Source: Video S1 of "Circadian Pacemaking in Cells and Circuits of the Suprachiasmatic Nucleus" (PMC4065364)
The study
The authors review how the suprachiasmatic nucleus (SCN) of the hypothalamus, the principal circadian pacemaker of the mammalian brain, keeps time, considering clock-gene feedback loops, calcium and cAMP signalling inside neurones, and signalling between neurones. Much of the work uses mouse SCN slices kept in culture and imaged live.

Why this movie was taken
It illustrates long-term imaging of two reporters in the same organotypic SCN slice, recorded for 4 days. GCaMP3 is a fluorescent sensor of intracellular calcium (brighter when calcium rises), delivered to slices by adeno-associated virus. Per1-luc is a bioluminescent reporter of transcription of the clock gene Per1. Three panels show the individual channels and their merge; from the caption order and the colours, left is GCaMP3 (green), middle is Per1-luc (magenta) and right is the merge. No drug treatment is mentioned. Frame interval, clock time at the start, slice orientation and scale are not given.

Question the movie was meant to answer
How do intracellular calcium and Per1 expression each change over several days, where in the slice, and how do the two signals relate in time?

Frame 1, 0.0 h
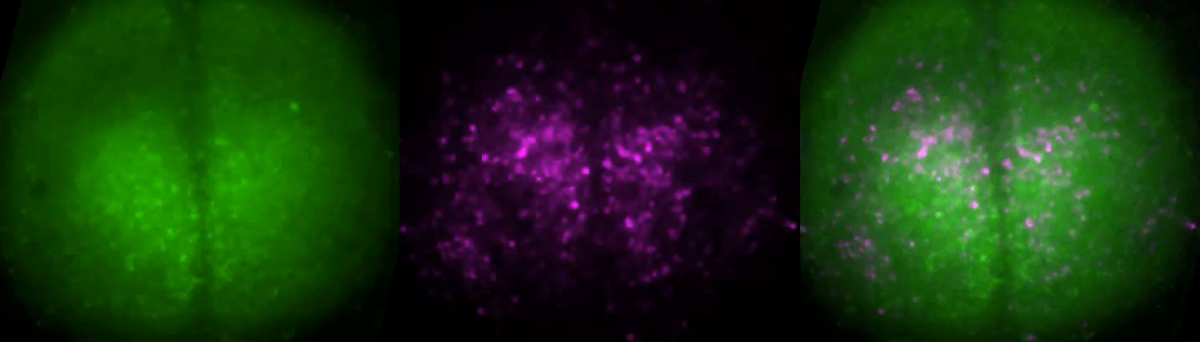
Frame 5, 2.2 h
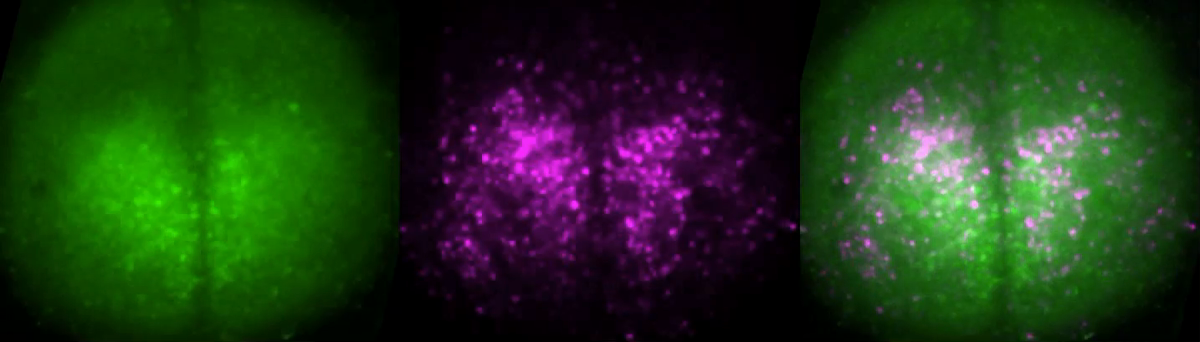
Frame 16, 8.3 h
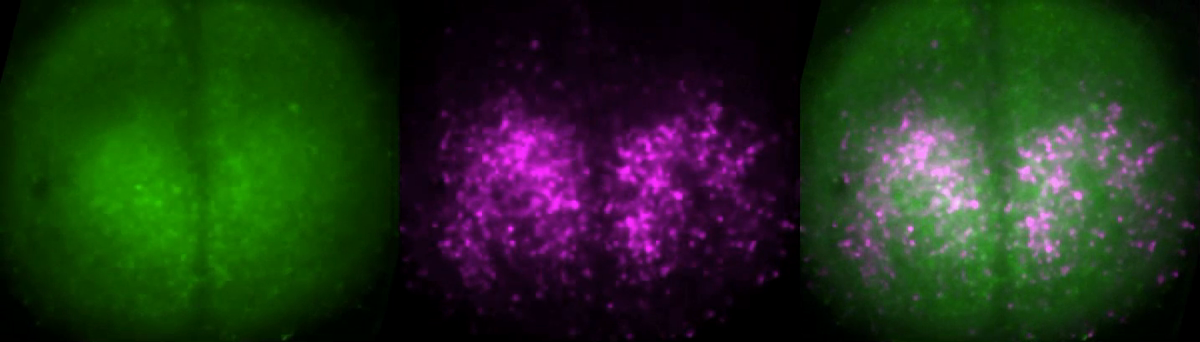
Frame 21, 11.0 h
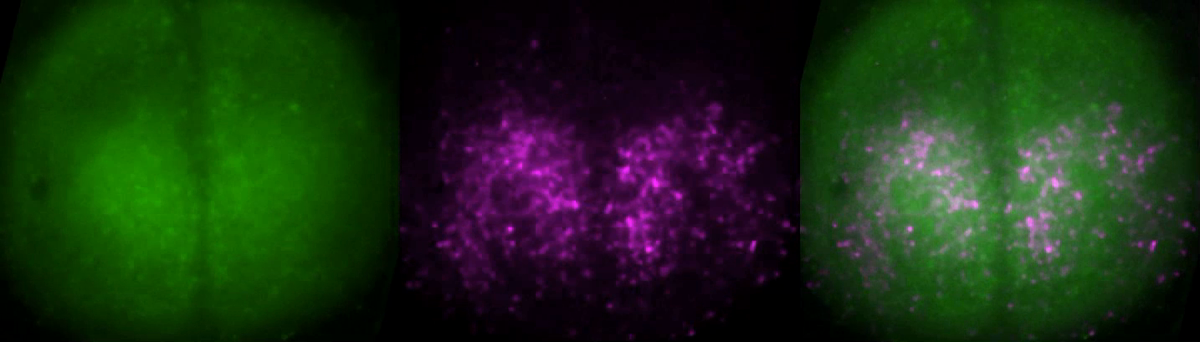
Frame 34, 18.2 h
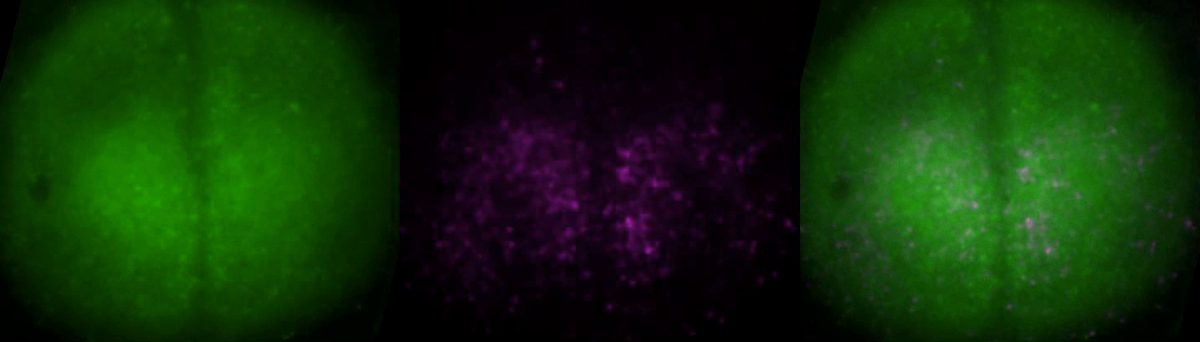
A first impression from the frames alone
The calcium wave crosses the tissue in about 1 h while the Per1-luc wave takes about 3 h, so the calcium-to-Per1 lag varies by region. Seen in the frames (measured in the earlier notes): Per1-luc crests first in the medial cluster and about 3 h later at the lateral edges in each cycle. GCaMP3 turns down nearly everywhere within about 1 h, so the lag grows from about 2 h at the leading end to about 4 h laterally. Known: calcium depends partly on firing and network input, whereas Per1 depends on the cell-autonomous loop plus CREB. Inference: the network may align calcium more tightly than it aligns clock genes, so cells could run at different calcium-to-gene phase angles by position. Alternatives are widefield blur of GCaMP3, which would compress its wave, or regionally different luciferase decay.

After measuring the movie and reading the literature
Uniform calcium timing is partly a blur effect
In one brain-clock slice calcium seems to rise and fall almost together while a clock gene sweeps across over hours, but an early calcium zone is hidden under out-of-focus light, so the recording does not show that calcium is more tightly aligned than the gene.

What cannot be tested comes first: there is one slice, no optical sectioning, no tetrodotoxin and no same-cell readout. The cause is therefore inferred.

The movie shows an SCN slice with a calcium and a Per1 reporter. The first reader saw calcium turn almost together everywhere, while Per1 swept outward, so that the delay grew with distance.

In raw pixels most of this is seen. The calcium centroid spreads by about 2.2 frames, Per1 by about 7.8, and both maps repeat. Raw lag is 1.6 frames dorsomedially, 5.1 in core, 5.8 laterally and 7.5 ventromedially. Dorsomedial lag is shorter than core in 6 of 6 side-cycles; lateral lag is clearly longer only on the right. A cycle is about 46 frames, so a frame is probably nearer 0.52 h than 0.55 h.

The dorsomedial shortening is largely explained by haze on the left and undecided on the right. Calcium there is weak beside a bright core whose waveform reaches outside the nucleus. Fitting out that waveform leaves an early calcium signal in 6 of 6 side-cycles, in the triangle that leads in Per1. A haze-resistant contrast measure recovers planted timing and shows at most 0.29 frame of false lead under synchrony. With it the dorsomedial lag is within one frame of core in 4 of 6: left 3 of 3, right 1 of 3. In two right cycles calcium leads by only 0.5 and 1.3 frames against 2.0 for Per1, which counts against haze as the whole answer. Still, the claim that calcium is more tightly aligned than Per1 is not supported.

Published work fits. Noguchi et al. found similar calcium and PER2 maps with a mostly uniform lag and some dorsomedial exceptions. The parent study describes a dorsomedial-to-ventrolateral calcium wave, and Patton et al. a calcium wave comparable to Per2.

Haze does not explain one feature. Ventromedial lag exceeds core in 6 of 6 side-cycles, by 1.7-4.8 frames in the contrast measure at sigma 1.5-4. But it shrinks to 0.3 or below in two of six at wider filters and is unstable after static texture is removed, and cell-scale patterns of the reporters do not match there (r=0.05), so different cells may be involved. Early ventral calcium is known in VIP neurones, whose Cry1 reporter is early too. It is a lead only.

The source review gives the mean order and the gene wave, without regional lag.

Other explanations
1. The network aligns calcium more tightly than Per1 (first reader). ~15%. For: raw spread 2.2 v 7.8 frames; right dorsomedial contrast lead smaller for calcium than Per1 in 2 of 3 cycles. Against: early residual in 6/6; left contrast leads equal in 3/3; a truly synchronous field leaves no early lead. Tetrodotoxin test absent.

2. A real local phase angle ventromedially. ~20%, compatible with the best explanation. For: excess lag in 6/6 raw and 6/6 contrast (sigma 1.5-4). Against: it shrinks with filter scale, to -0.2/3.4/3.6 left and 2.3/0.3/2.6 right at sigma 2-8, and with static texture removed some left values fail or turn negative (-3.3, two undefined); calcium precedes core only on the left; cell-scale GCaMP and Per1 maps do not match there (r=0.05).

3. Different cells carry the two reporters in some regions. ~35% as the reason for rival 2's signal. For: cell-scale amplitude match r=0.27 dorsomedial, 0.10 core, 0.12 lateral, 0.05 ventromedial. Against: weak match is also expected from haze and noise.

4. Regional luciferase decay. ~10%. Maximum fractional decline 0.060 dorsomedial, 0.073 core, 0.075 lateral, 0.070 ventromedial per frame, one cycle of three quoted; a common decay keeps the order. Local decay not measured.

5. Saturation, drift, repeated frames: <5%.

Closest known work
Nearest: PMC5562299 (passages opened). GCaMP3 and PER2::LUC in five slices: similar spatial patterns, lag relatively uniform at 4-6 h, a minority of dorsomedial cells with very different calcium phase. Same question answered in cell-like regions, and it speaks against a smooth lag gradient. Differs: PER2, and its outliers are dorsal.

PMC3666084 (passages opened): parent study; calcium wave starts dorsomedially and passes ventrolaterally; Per1-luc follows by 2.6 h. Core lag here (~5 frames, ~2.6 h) agrees.

PMC7341843 (passages opened): pan-neuronal calcium wave comparable to Per2::Luc; VIP-cell calcium early, ventral to dorsal; a few dorsomedial-lip neurons rise early. Differs: VIP-cell Cry1-luc is early too, so no long VIP lag is implied.

PMC5290527 (passages opened): calcium leads PER2 by ~6 h across the SCN; the regional lag change reported is in Cry1/2 knockouts.

PMC8521297 (passages opened): calcium used as a whole-field phase reference only.

Left as new: only the unproven ventromedial excess lag.

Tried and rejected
Single puncta with annulus subtraction: net calcium phase SD 4.7 frames v 4.5 for Per1, repeatability r 0.46-0.62, no clear map; subtraction inflates phase, so not used. Dynamic 95th-percentile contrast: unusable dorsomedially. NMF/PCA: an early medial component, not unique. Subtracting a chosen fraction of core waveform: dorsomedial peak moves with the fraction (52 to 39 in one cycle), so no absolute calcium phase is claimed. 10% onsets: dorsomedial calcium ~7-8 frames before core, before Per1 too, but contaminated by baseline ramps outside the SCN. Constant lag plus blur: wrong ventromedially. Ten filter settings: dorsomedial excess lag near zero on the left without texture removal, but -1.7 to +4.7 on the right; wider scatter with texture removal.

